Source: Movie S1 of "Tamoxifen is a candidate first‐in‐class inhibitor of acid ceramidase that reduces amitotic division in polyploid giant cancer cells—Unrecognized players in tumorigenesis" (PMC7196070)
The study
The authors work with polyploid giant cancer cells (PGCC), very large cancer cells with extra DNA, obtained by gamma-irradiating human prostate cancer, melanoma and glioblastoma lines. They ask how these cells arise and behave, and test what the acid ceramidase inhibitor LCL521 and tamoxifen do to them.

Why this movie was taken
It belongs to the basic description of PGCC, before any drug is tested. It shows live PPC1 prostate adenocarcinoma cells; the matching figure concerns irradiation (8 Gy for this line), but the dose and time after irradiation are not stated for this movie. The supplied caption says only "Movie S1"; the identification rests on that and the file order. Single panel, phase contrast, 20x, no fluorescent marker. Images were taken every 15 min for up to 72 h; the file has 167 frames and may be cropped in time. No clock is printed. Scale bar 50 µm.

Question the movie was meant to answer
How do giant cells come about in this culture; do individual cells change in size or nuclear appearance, divide, or merge with neighbours over time?

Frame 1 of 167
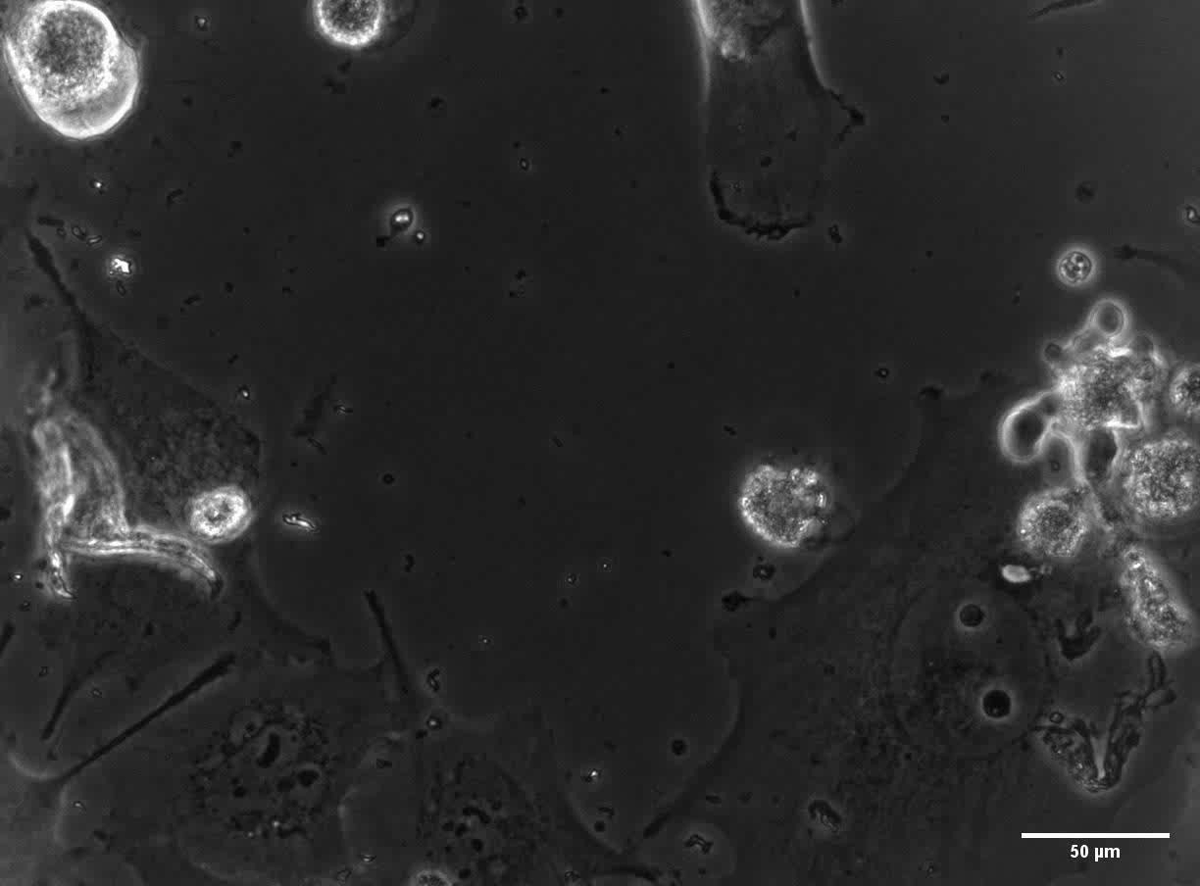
These are PPC1 prostate cancer cells, apparently after irradiation, and the culture already contains giants beside dying or detaching cells. Normally a PPC1 cell copies its DNA once, rounds up and splits in two. In other irradiated lines, damaged cells may slip out of mitosis, fail cytokinesis or re-replicate their DNA, so genome, nucleus and cytoplasm grow together; cell fusion is the alternative route. The movie can separate these, because each leaves a different history of rounding, division or merging.

Beside the clustered round cells, one very flat cell has spread over well more than 100 µm, with a faint outline, probably its nucleus, about 50 µm across. The two dense spheres inside that outline are probably enlarged nucleoli, although vacuoles or droplets are possible. Phase contrast cannot measure its DNA, so polyploidy is inferred from size. Other broad, adherent cells spread nearby, and one extends a wide lamella with a thickened, ruffle-like edge, which suggests migration.

The refractile, granular round cells have lost their spread shape; the cluster with large blebs is probably dying, whereas the smooth, large round cell could be in mitosis or merely loosely attached. A single frame shows no division or fusion.

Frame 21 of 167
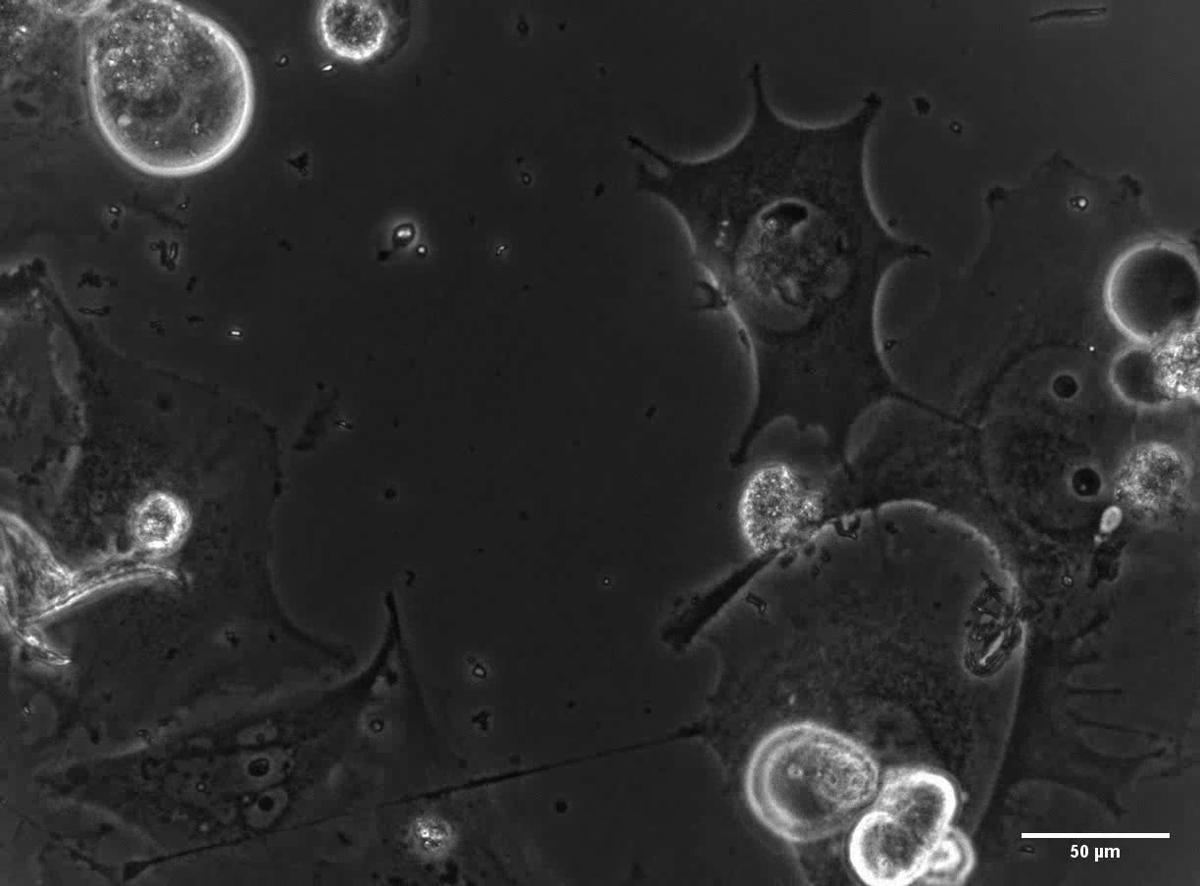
Over about 5 h, the giants travel and change shape, but none clearly divides. The giant with the two dense spheres carries its nucleus roughly 80 µm past the dying cluster, mostly in the second half, while a second giant advances from below into the ground it leaves. Contact may prompt this retreat, though independent migration is possible. The spheres keep their spacing within the moving outline, which favours nucleoli in one large nucleus.

The cell with the wide lamella crawls fully into view, exposing a large, irregular nuclear region, then draws its edge into concave arcs between anchored points. Actomyosin probably pulls against the remaining adhesions.

The blebbing cell inflates large, clear blebs, suggesting loss of membrane–cortex attachment during death. The smooth round giant stays rounded without dividing, so ordinary mitosis is less likely than I allowed; swelling or mitotic arrest remains possible.

At the lower left, two flat neighbours part rather than merge. Their boundary stays visible while one slides toward the field edge, its nucleus going with it and a tail stretching behind. The cell that stays holds several nucleus-like bodies, which were already there at the start and so did not come from this neighbour.

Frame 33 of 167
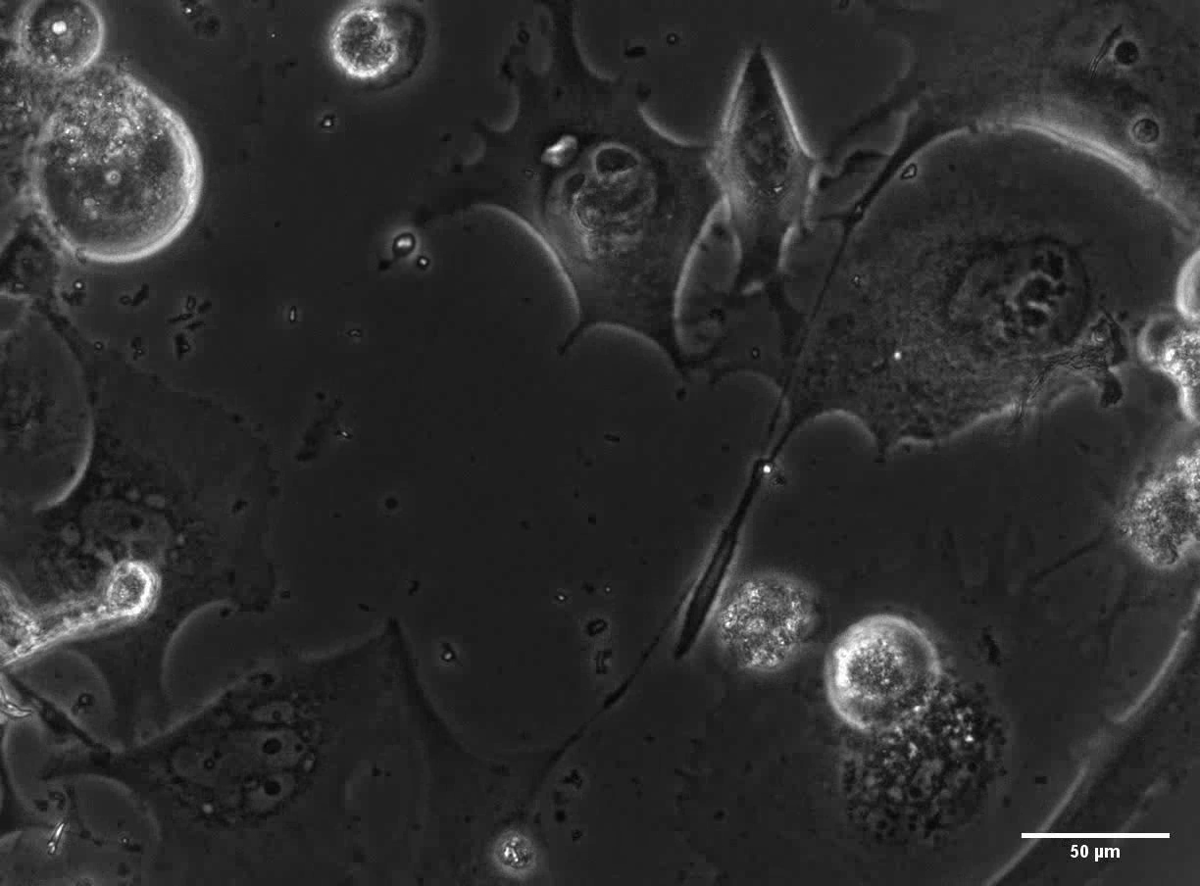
Giant size does not prevent rapid crawling: over 3 h the second giant advances, and in the last 2 h its nucleus travels roughly 115 µm. Its broad front follows the two-sphere giant while its rear draws into arcs, presumably as actomyosin contraction breaks old adhesions. The two-sphere giant moves ahead by a similar distance, still consistent with contact-driven retreat, and a long, thinning strand at their border is probably its retraction tail. The follower's nucleus now shows several irregular dense bodies, probably enlarged nucleoli.

Two refractile round cells came in from below on top of the follower, separate from the original dying cluster. One abruptly collapses within 15 min into a dark granular remnant, indicating loss of membrane integrity; the other stays round as the follower crawls away from both.

The spindle-shaped cell beside the irregular giant crawled in from outside the field, so it is neither a daughter nor a bud, and a boundary remains between them.

The lower-left cell keeps its nucleus-like bodies together, favouring multinucleation over chance overlap; their origin remains unseen.

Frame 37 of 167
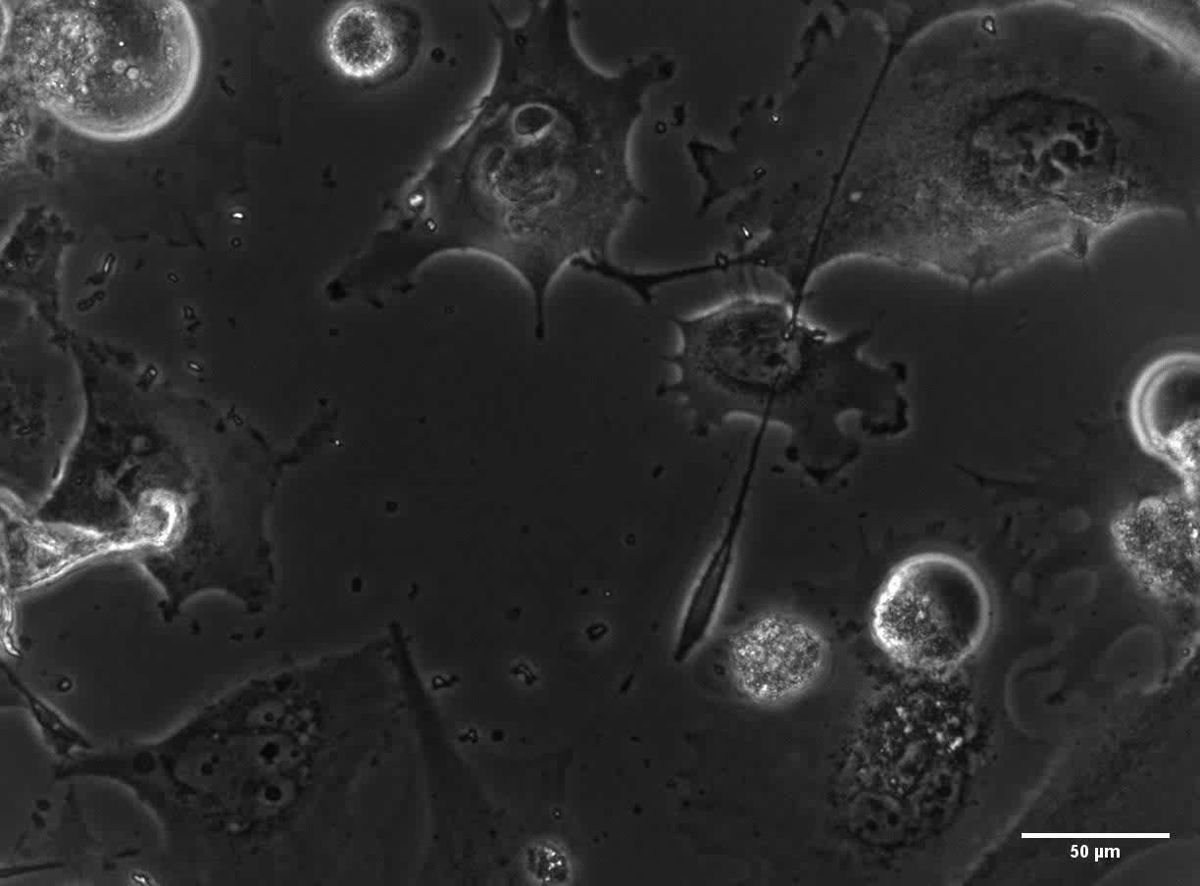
The spindle-shaped cell shows that close contact here need not end in fusion: within this hour it slips out from between the two giants and spreads separately. It first shortens, then pushes thin lamellae into open ground while its rear bulk briefly swells into a refractile sphere. Fifteen minutes later the sphere is gone and one flat cell with one visible nucleus and ruffled edges remains. Actomyosin contraction probably freed the rear, and actin polymerisation drove the spreading; the sphere could be a transient bleb or rounded cytoplasm. No second daughter appears, so this is not a completed division.

The follower giant's nucleus advances another roughly 50 µm behind scalloped, retracting rear edges. The long strand persists after the two-sphere giant's body has left view. It still runs from its thick foot up past the follower and out of the field, so it may remain attached to the departed cell; its other end cannot be seen.

Above the dark remnant, the round cell's granules gather opposite a clear dome, probably a large, water-filled bleb. The lower-left cell keeps its cluster of nucleus-like bodies, without dividing.

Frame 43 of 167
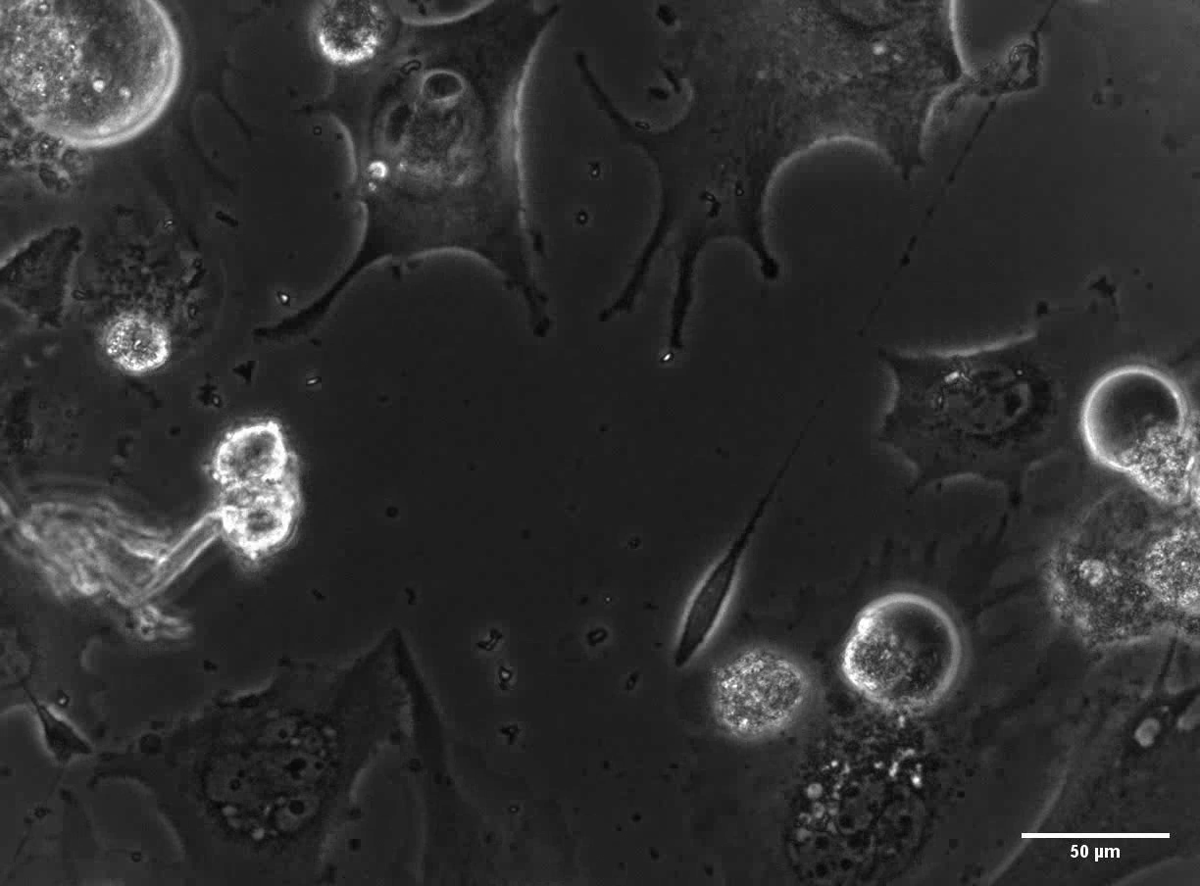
A flat cell at the left edge, about 90 µm across, probably enters mitosis and begins to divide. Within 15 min it gives up its spread shape for a smooth, refractile sphere about 33 µm across, stays round for about 45 min, then becomes two similar lobes of about 25 µm with blebbed surfaces. Together they roughly conserve the sphere's volume, as expected if an actomyosin ring is pinching it in two. Chromosomes are not visible and apoptotic blebbing can look similar, so respreading of two daughters is the test; failed cleavage would leave one cell, possibly binucleate. Though smaller than the giants, this cell is not shown to be diploid: in later work on irradiated PPC1 cells, polyploid cells were enriched with a 20 µm filter (PMC8125704), a size this sphere exceeds.

The giants do not join. The irregular giant loses its connecting arm to the follower, whose nucleus leaves the field behind long retraction tails. The small cell crawls about 80 µm farther, but the strand does not follow. Once the follower's margin clears it, the strand straightens toward the corner where the two-sphere giant left, thin and beaded, as a membrane tail under tension would.

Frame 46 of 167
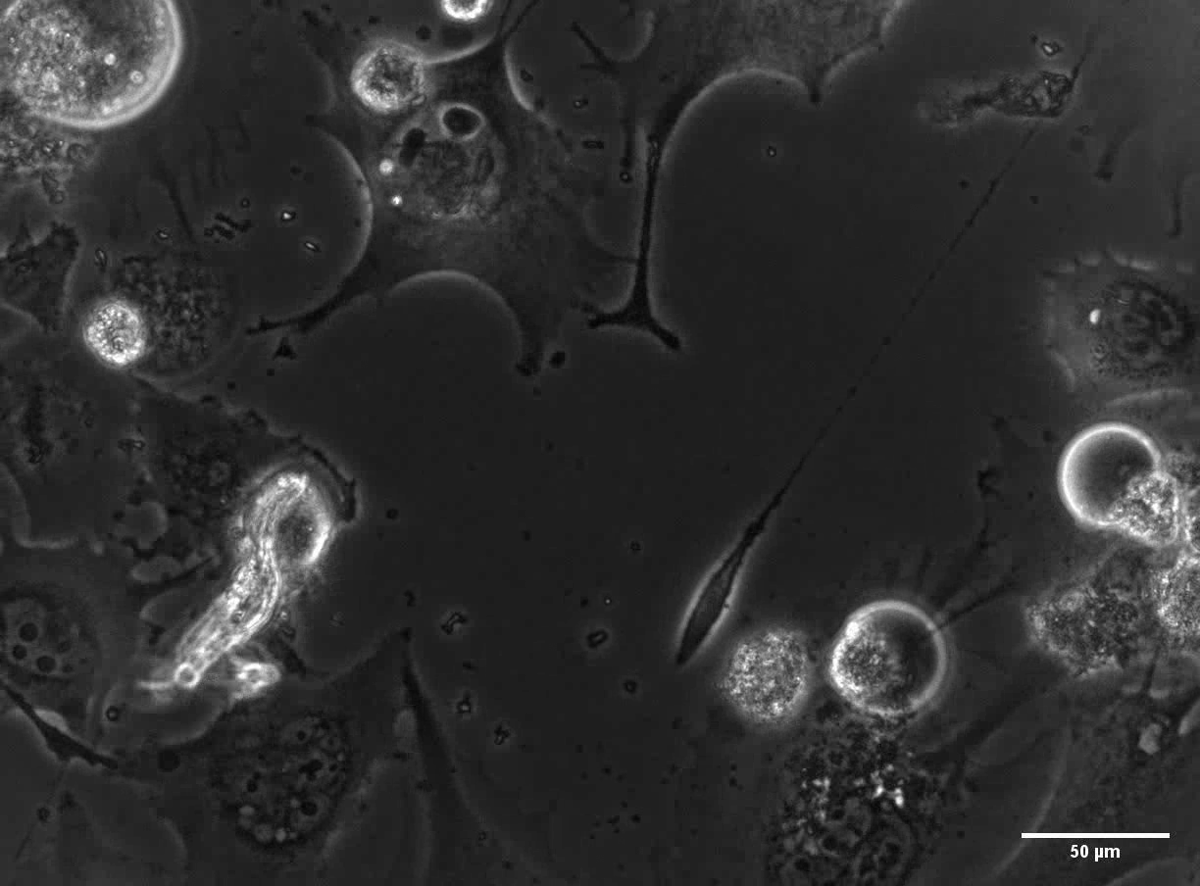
The dividing cell is leaving mitosis, but whether it has produced two daughters is still unsettled. Within 15 min of the two-lobed stage, flat, ruffled cytoplasm has spread above a single refractile body about 25 µm across, with a second, smaller flat patch below that soon shrinks. By 45 min the upper part resembles a flat interphase cell with a faint nucleus, while the refractile body dims and probably begins to flatten against the fibrous material. Such quick respreading argues against apoptosis. Asynchronous daughters would fit, but one cell with a rounded bulge, as the spindle-shaped cell briefly had, or failed cleavage would also fit; no second nucleus is clear.

The follower giant withdraws further, drawing its tails into one long stalk with a splayed foot. It drops the granular debris it had carried along its rear edge. The strand passes this debris and reappears on its far side, heading for flat, ruffled cytoplasm at the field edge, so its anchor is probably a cell beyond rather than the debris. The small cell crawls another 55–60 µm. A round granular cell now overlaps the irregular giant, but its boundary remains, so there is no fusion.

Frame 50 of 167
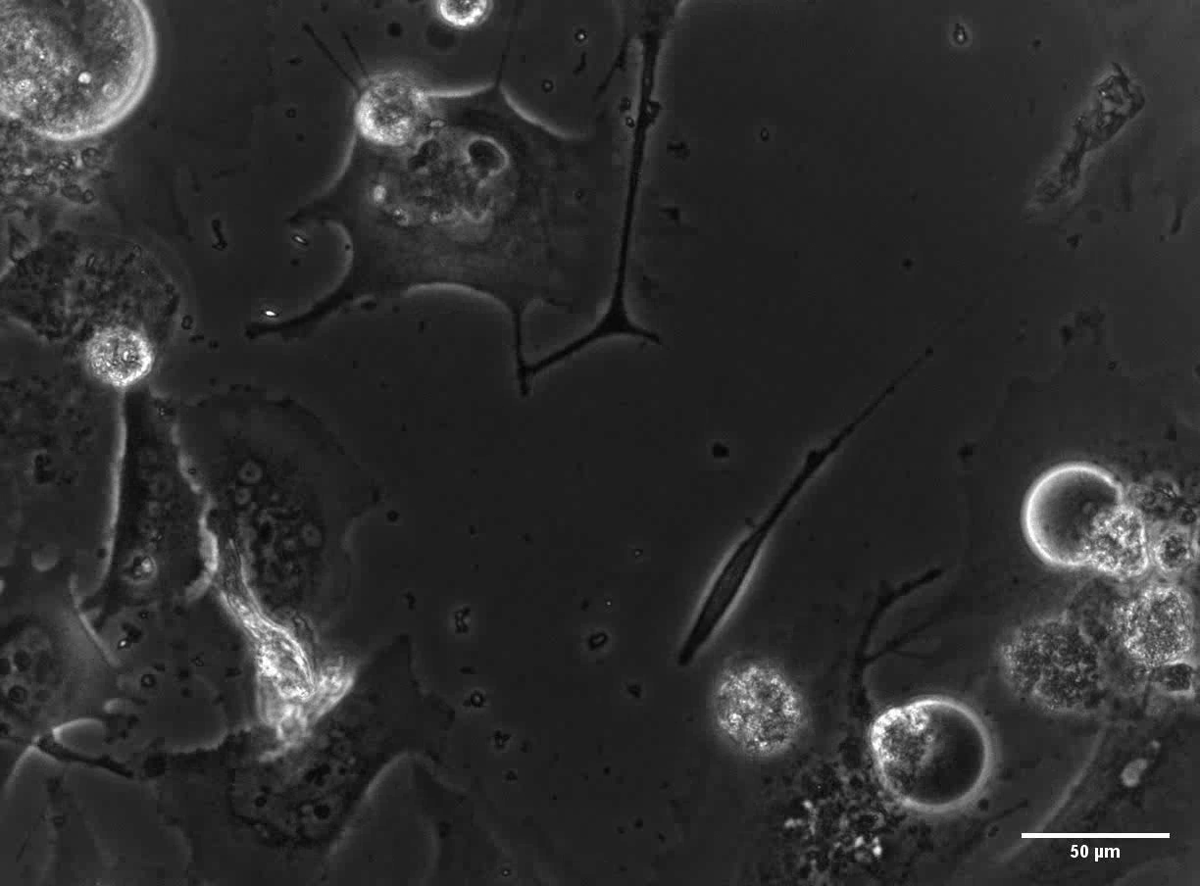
The dividing cell now appears to have made two daughters, which makes failed cleavage less likely. Within 15–30 min the refractile body flattens beside the first respread cell, and each then shows its own nuclear region on either side of a persistent, ruffled boundary. Actin-driven spreading probably restores their adhesion, but a fine cytoplasmic bridge could remain. The second daughter is broader, and its large nuclear region, like its sister's, contains several ring-like bodies: nucleoli are possible, as are small nuclei formed after faulty chromosome segregation, or vacuoles. Thus a cell in this culture may divide and leave daughters with unusual nuclear regions.

The strand draws material toward its thick lower end while the stretch nearest the dropped debris thins almost to invisibility. A faint thread can still be followed across most of that gap at the end, so the strand may be stretched rather than broken.

The follower giant's trailing foot extends a thin process to the irregular giant's arm; contact resumes, but their cell bodies stay separate, without fusion. The blebbed round cell drifts about 35 µm without dividing.

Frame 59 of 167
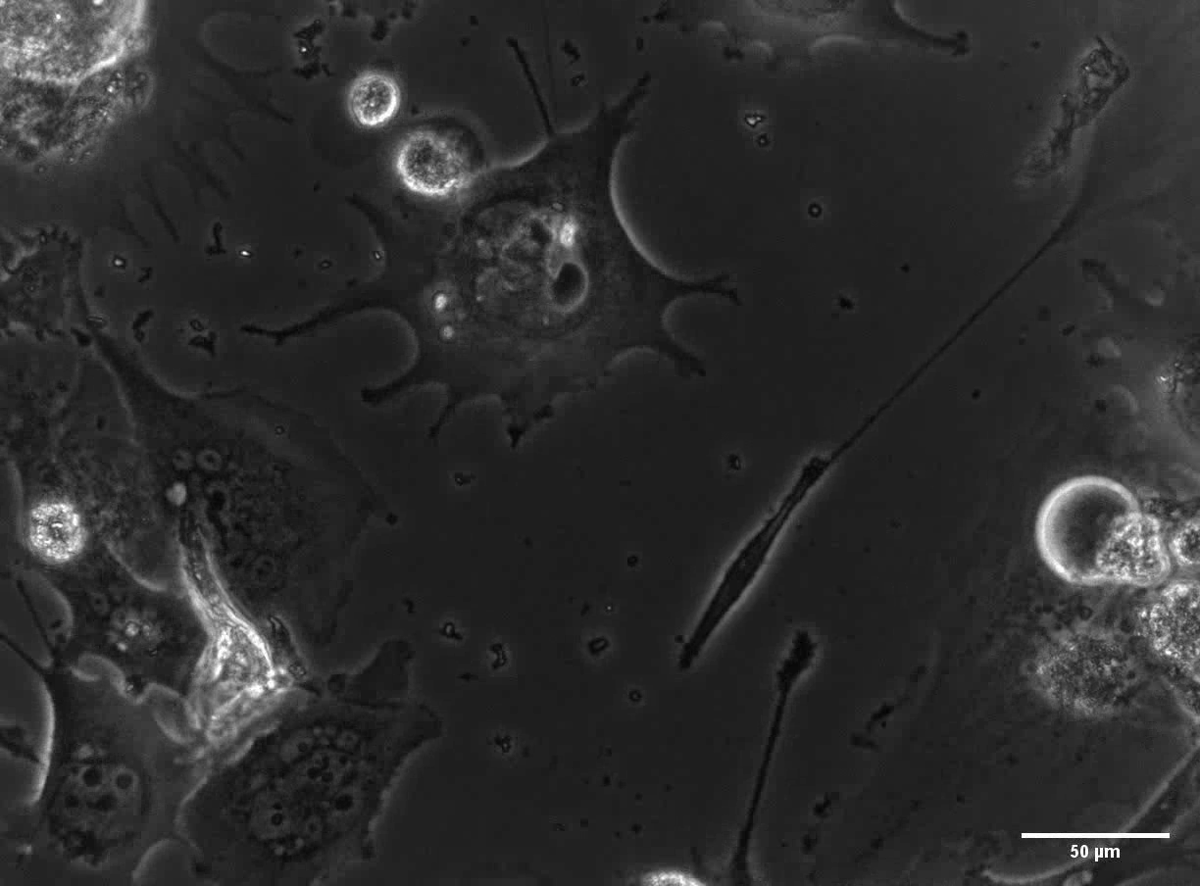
Over about 2¼ h, the irregular giant migrates without dividing. Its nuclear region travels roughly 40 µm as the cell spreads into a star, with concave edges between many short arms, as expected when actomyosin pulls against scattered adhesions. It spreads across the follower's trailing foot, whose stalk thins and disappears. By the end the foot is indistinguishable, but a retracting or stranded tail overlapping the giant explains this without fusion.

The two daughters remain separate. The narrower one withdraws its upper tip while another flat cell, with a round granular cell on it, advances between their upper ends. That strengthens the case for completed cytokinesis. The broader daughter's ring-like bodies fall to about three while dark, nucleolus-like material becomes clearer among them, so at least some rings are temporary.

The strand's thin stretch thickens again and joins the margin of a flat sheet of cytoplasm beside the debris. It is therefore a process of a living cell whose body lies beyond the field, which fits the departed two-sphere giant.

At the lower left, one cell's dark bodies lie within a single nuclear outline, favouring nucleoli there; its neighbour's many ringed bodies remain ambiguous.

